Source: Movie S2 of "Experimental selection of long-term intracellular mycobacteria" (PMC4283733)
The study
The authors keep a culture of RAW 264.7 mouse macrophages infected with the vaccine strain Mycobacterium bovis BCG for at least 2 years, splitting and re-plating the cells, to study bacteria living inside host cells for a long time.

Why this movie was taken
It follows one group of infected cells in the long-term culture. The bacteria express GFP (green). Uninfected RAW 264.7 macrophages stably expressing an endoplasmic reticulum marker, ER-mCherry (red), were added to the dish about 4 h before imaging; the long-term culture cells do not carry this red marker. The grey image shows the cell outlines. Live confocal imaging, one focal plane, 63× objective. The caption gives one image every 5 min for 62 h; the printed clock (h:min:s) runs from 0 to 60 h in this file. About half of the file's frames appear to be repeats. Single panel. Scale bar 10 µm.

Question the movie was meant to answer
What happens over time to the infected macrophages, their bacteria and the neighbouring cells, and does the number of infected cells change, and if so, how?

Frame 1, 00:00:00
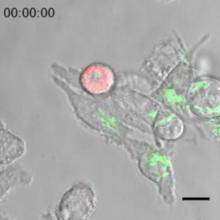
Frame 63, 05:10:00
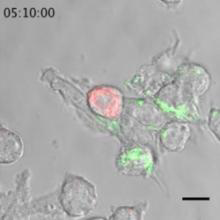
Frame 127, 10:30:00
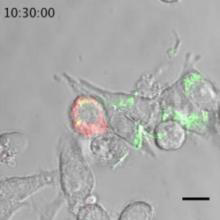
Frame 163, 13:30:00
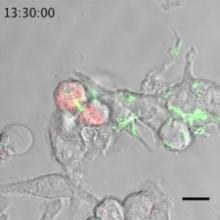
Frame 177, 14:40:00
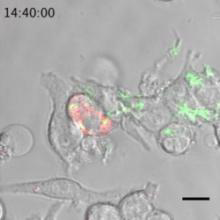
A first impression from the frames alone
BCG overlaps the recipient as the donor retracts and rounds, hours before the donor looks dead. Seen: after more than five hours of contact without lasting overlap, a GFP bar crosses the recipient's ER at 05:50, as the neighbour withdraws its tail and rounds (05:40 to 06:10). The neighbour turns into a granular body only from about 09:30, and patches inside the ER ring are clear by 10:30. Inference: detachment of a failing host, rather than its lysis, may hand over bacteria, by nibbling of donor cytoplasm or capture of rods left on retraction fibres. This differs from simple death followed by re-uptake.

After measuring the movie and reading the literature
Bacteria overlap clean macrophage before its neighbour swells
In one filmed event, vaccine-strain bacteria first overlap a clean macrophage as the infected cell touching it rounds up, about three and a half hours before that cell swells and looks dead, but one focal plane cannot prove uptake and a second, already dying infected cell nearby may be the source.

What is missing comes first. Uptake needs a z stack, donor life needs a death dye, and nibbling needs a donor membrane label; the files have none. The case is one recipient in one movie, and S1 and S3 have no recipient marker.

The paper's account is death first, uptake second. Fig. 2D marks the donor dead at 09:45 and the recipient infected at 12:10, with no panel between 01:10 and 09:45.

The pixels show something earlier. From 00:00 to 05:40, 0 of 35 sampled frames have green inside the recipient, although the donor's bacteria often touch its edge. At 05:50, 06:00 and 06:10, 3 of 3 frames do, with 93, 87 and 42 pixels, while the donor loses its tail and rounds. At 06:10 the bar is beside the nucleus and the donor is separate in the plane. Strong overlap then nearly disappears for over two hours, with small patches in 3 of 15 frames. Mean green stays raised (2.65 against 0.22), in 14 of 15 frames after correction for focus, area and outside green. Strong patches return in 3 of 3 frames at 08:50-09:10; the donor swells at 09:20 and is granular at 09:30. They vanish again briefly, then appear in 18 of 18 frames from 10:40. The observation is confirmed, with the correction that overlap is intermittent.

Several measurements oppose the simple reading. At 05:50 the plane misses the nucleus, and only 2 of 35 earlier frames are comparable. From 08:50 on, overlap area depends on plane (r=0.50). The recipient is flatter in the gap, so the correction extrapolates. A second infected cell, missed by the first reader, looks dying by about 05:00-05:20, is drawn in and meets the donor's green strand by 05:30; it may be the source, which would restore ordinary uptake after death. In S3, 2 of 2 infected cells that round and divide in contact keep visible bacteria.

I put real uptake at 05:50-06:10, before the rounding neighbour swelled, at about 0.5. Early apoptosis or failed mitosis of that neighbour remain open. Cause and mechanism are untested.

The nearest paper opened shows Francisella passing between live macrophages; M. marinum moves by transient fusion; M. tuberculosis spreads through dead cells; and pre-necrotic infected cells were partly engulfed without significant transfer. What remains new is one timing: first overlap at host rounding, before visible death.

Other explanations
1. Z overlap: the 05:50-06:10 bar lay in the donor's tail or strand above or below the recipient, true uptake later; about 0.35. For: plane off the nucleus at 05:50, tail beside the recipient, overlap area depends on plane, signal fades. Against: bar by the nucleus at 06:10 with nucleus in plane; 0 of 2 comparably off-plane earlier frames overlap (few); raised residual in the gap. Even here, overlap at 08:50-09:10 precedes swelling by 10-30 min.
2. Source is the lower infected cell, already granular by about 05:00-05:20, linked to the green strand at 05:30-06:00 and gone from the plane by 08:10; about 0.35-0.4. This would be ordinary death then uptake. Against: the bar appears at the recipient's far upper-left side.
3. The rounding donor was already in early apoptosis with outline intact, so this is early efferocytosis; about 0.4, compatible with the best reading. For: paper reports long-term infected cells Annexin V positive. No dye in this movie.
4. Donor rounding was mitotic and then failed; about 0.2. For: smooth ball, midline in 1 frame at 08:50. Against: no division; it swells.
5. Colour bleed or compression: unlikely, under 0.05 for the bar (0 of 35 baseline frames); less firmly excluded for the weak gap signal, because the recipient's shape changed.
Rivals 2-4 overlap, so figures do not sum to 1.

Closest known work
Nearest: PMC4786427 (opened). Francisella passes between live macrophages on contact, linked to trogocytosis, and both cells typically stay motile; it also cites Onfelt 2006 for direct M. bovis transfer between macrophages (not opened; search in a check did not find it). Same: contact transfer before lysis. Differs: bacterium; donor here dies about 3.5 h later.
PMC6499538 (opened): merocytophagy, partial eating of living cells, with donor membrane around bacteria; that membrane evidence is absent here.
PMC12043706 (opened): microbes stimulate merocytophagy; cites M. marinum.
PMC5610147 (opened): M. marinum moves from resident macrophage to monocyte by transient fusion in zebrafish.
PMC5319838 (opened): M. tuberculosis spreads by uptake of dead infected macrophages.
PMC3220711 (opened): naive macrophages partly engulf pre-necrotic infected ones without significant bacterial transfer; closest in timing, opposite outcome.
Left as new: only the timing, in 1 BCG event, of first overlap at donor rounding and before visible donor death.

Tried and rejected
- Colour bleed or compression as the source of the bar: rejected, 0 of 35 baseline frames and no rise outside the cell.
- Continuous overlap from 05:50: rejected at the strong threshold; only a weak mean rise remains in the gap.
- Focus as the whole explanation: not settled. 06:10 is in the nuclear plane with overlap, but overlap area depends on plane from 08:50 on (r=0.50).
- Timing the lower cell's death by texture: rejected; texture rises with rounding by 04:10-04:20, so onset is by eye. A first tracker lost this cell.
- Repeats in S1 and S3: no recipient marker.

